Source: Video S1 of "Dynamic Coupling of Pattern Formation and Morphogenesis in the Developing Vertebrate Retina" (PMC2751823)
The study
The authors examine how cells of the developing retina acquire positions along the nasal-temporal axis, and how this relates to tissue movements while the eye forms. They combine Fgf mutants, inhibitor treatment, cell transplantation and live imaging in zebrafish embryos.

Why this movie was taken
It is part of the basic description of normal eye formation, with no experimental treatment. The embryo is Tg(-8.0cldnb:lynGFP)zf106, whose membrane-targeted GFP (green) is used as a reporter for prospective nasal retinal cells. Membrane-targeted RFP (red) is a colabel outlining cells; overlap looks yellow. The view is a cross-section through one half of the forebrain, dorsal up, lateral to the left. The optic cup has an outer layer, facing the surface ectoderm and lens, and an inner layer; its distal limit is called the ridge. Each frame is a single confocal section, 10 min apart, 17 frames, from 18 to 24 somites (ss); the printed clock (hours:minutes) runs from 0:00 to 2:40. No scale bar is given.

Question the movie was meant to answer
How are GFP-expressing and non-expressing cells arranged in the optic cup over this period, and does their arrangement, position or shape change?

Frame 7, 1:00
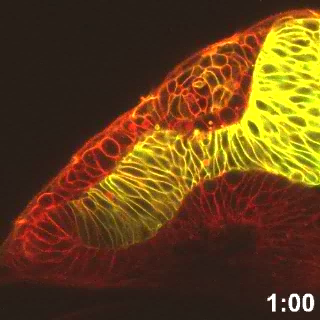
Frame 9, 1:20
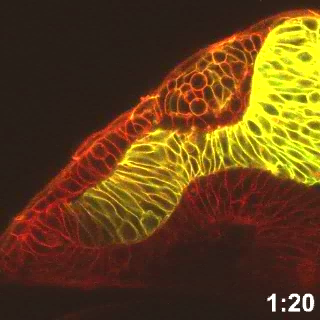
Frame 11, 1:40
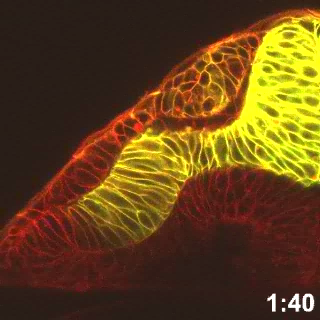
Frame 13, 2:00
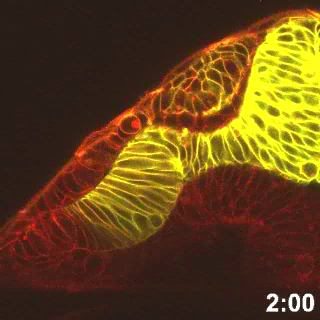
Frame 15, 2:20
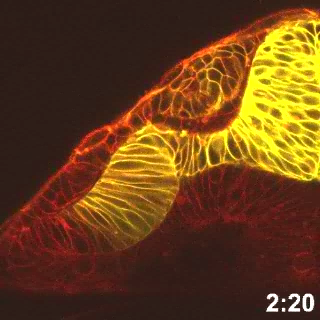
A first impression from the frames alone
A persistent apical crease advances from the stalk side while the reporter boundary is nearly still. Frames: jumbled profiles at the corner become columns that bunch at an apical notch by 1:40 to 2:00. The crease loosens, persists and is sharpest at 2:40, while the apical face of the GFP domain shortens mainly from this end after 1:20. Inference: a second hinge, perhaps driven by apical constriction or by stalk compression, may compact the prospective nasal block independently of rim movement. The background describes only the ridge as a limit of the cup.

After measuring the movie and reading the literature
A notch sharpens where eye meets stalk
In the one embryo filmed, the inner corner between the forming retina and the stalk joining it to the brain sharpens into a notch as the stalk beside it thins by about a third, but the movie does not show that the notch is an independent hinge squeezing the retina.

What is missing comes first: there is one embryo and one optical plane, no later repeat, no volume, no contractility marker at these stages and no cut. The cause of the crease is therefore untested.

As the zebrafish optic vesicle becomes a cup, the outer layer becomes retina while a stalk keeps it joined to the forebrain. The reader saw a crease on the ventricular (apical) side where they meet, and proposed a second hinge compacting the nasal retina from the stalk end.

The crease is seen in 1 of 1 embryo. The contour bends 18-19 degrees in frames 1-4, with no stable position, and 41-45 in frames 16-17, at two of three thresholds; the lowest threshold was unstable and lacks the trend. From 1:00 to 2:40 the corner moves laterally 17 px (28 by eye). Forebrain drift is under 4 px. Membranes bunch at 1:40-2:00, but the contour never clearly loosens.

The second half of the observation fails. After 1:20 the notch-to-boundary distance is flat, and the distal GFP end itself moves 8-12 px with the eye. The stalk side does move more (15-23 px), so some gathering from that end is real in the tracking, but net apical shortening is only 4-12% and the basal face shortens 7-12%.

I first explained the corner by retinal thickening. Measured, the retina's thickness does not change (75-80 px), so that is withdrawn. Instead the stalk thins, by about 32% next to the corner and 20% further medially, and its apical border rises 18 px, while its distance to the forebrain grows from 105 to 116-123 px. That opposes stalk compression in this plane. A junction sharpening beside a thinning, lengthening stalk is my preferred account (about 60%), inferred from association. A changing section level during eye rotation could mimic thinning (about 23%): polygonal profiles lie in the corner, and Figure 3A's 18ss embryo already has a strong corner. A local apical hinge remains possible (about 12%); independence from rim movement cannot be judged while that movement continues.

The source draws the bend in Figures 3A and 3B, reports nasal compaction, and weighs pushing against pulling; no passage read discusses the corner. Figure S3 is too early, and Figure S8's apical markers stop at 15ss. Later papers opened describe basal constriction, rim flow and rim hinges, not a stalk-side crease in the passages read. Video S2 ends too early. What is left as new is a small measurement in one embryo.

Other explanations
1. Active stalk-side hinge (apical constriction of corner or stalk cells) compacting the nasal block independently of rim movement. For: membranes converge at the corner in frames 11-13; stalk-side apical point moves 3-12 px more than adjacent retina in 4 of 4 settings. Against: basal face shortens about as much as apical; rim movement is ongoing, so independence cannot be seen; no contractility marker, apical widths unresolved. About 12%.
2. Stalk compression pushing the retina. Against: stalk-point-to-forebrain distance lengthens and the stalk thins, the opposite of in-plane compression. About 3%.
3. Oblique fold drifting through one plane during anterior eye rotation. For: single section; polygonal profiles at the corner in frames 7-9 and 17; apparent stalk thinning could also be a changing section level; rotation is described in the paper; Figure 3A's 18ss embryo already has a strong corner although this movie's 18ss start has almost none. Against: gradual sharpening with a steady forebrain outline. About 23%.
4. Threshold, bleaching or display artefact. Against: seen by eye in membranes and at 2 thresholds; for: the lowest threshold does not show the trend. About 2%.

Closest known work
Nearest: PMC2751823 (opened; source): same movie, corner drawn in Figures 3A-B, compaction reported. Left as new: only the measurement, in 1 embryo, that the corner sharpens as the nearby stalk thins. 
PMC5110244 (opened, passages): basal constriction, no net apical constriction, zebrafish retina; stalk-side corner not treated in passages read. 
PMC4337729 (opened, passages): rim flow; layers connected distally and proximally at a central level; no stalk-side crease in passages read. 
PMC5380436 (opened, passages): basal shrinkage and rim migration; no stalk-side hinge in passages read. 
PMC10110496 (opened, passages): review; wedge-shaped hinge cells at the retina/RPE connection, not the stalk corner. 
PMC6262791 (opened, passages): 4D stalk formation and stalk cell elongation; no measured retina-stalk crease in passages read. 
PMC3243097 was tried for Kwan 2012 and was unavailable.

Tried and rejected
My own first explanation, a thickening retina beside a thin stalk: retinal thickness is constant at 75-80 px, so the thickening part is withdrawn. Smoothed contour curvature: dominated by pixel kinks. Lowest contour threshold (16): unstable and without the trend. GFP half-level boundary: weak in dim distal apical tissue. Flow endpoint depends on regularisation (-15 vs -23 px), so ranges are given. Fixed columns 195-225 include proximal retina early on, so thinning there is overstated; repeated relative to the corner and further medially. Stalk basal border: merges with placode, unusable. Apical widths of corner cells: unresolved at 320 px. Video S2 as a repeat: ends too early.

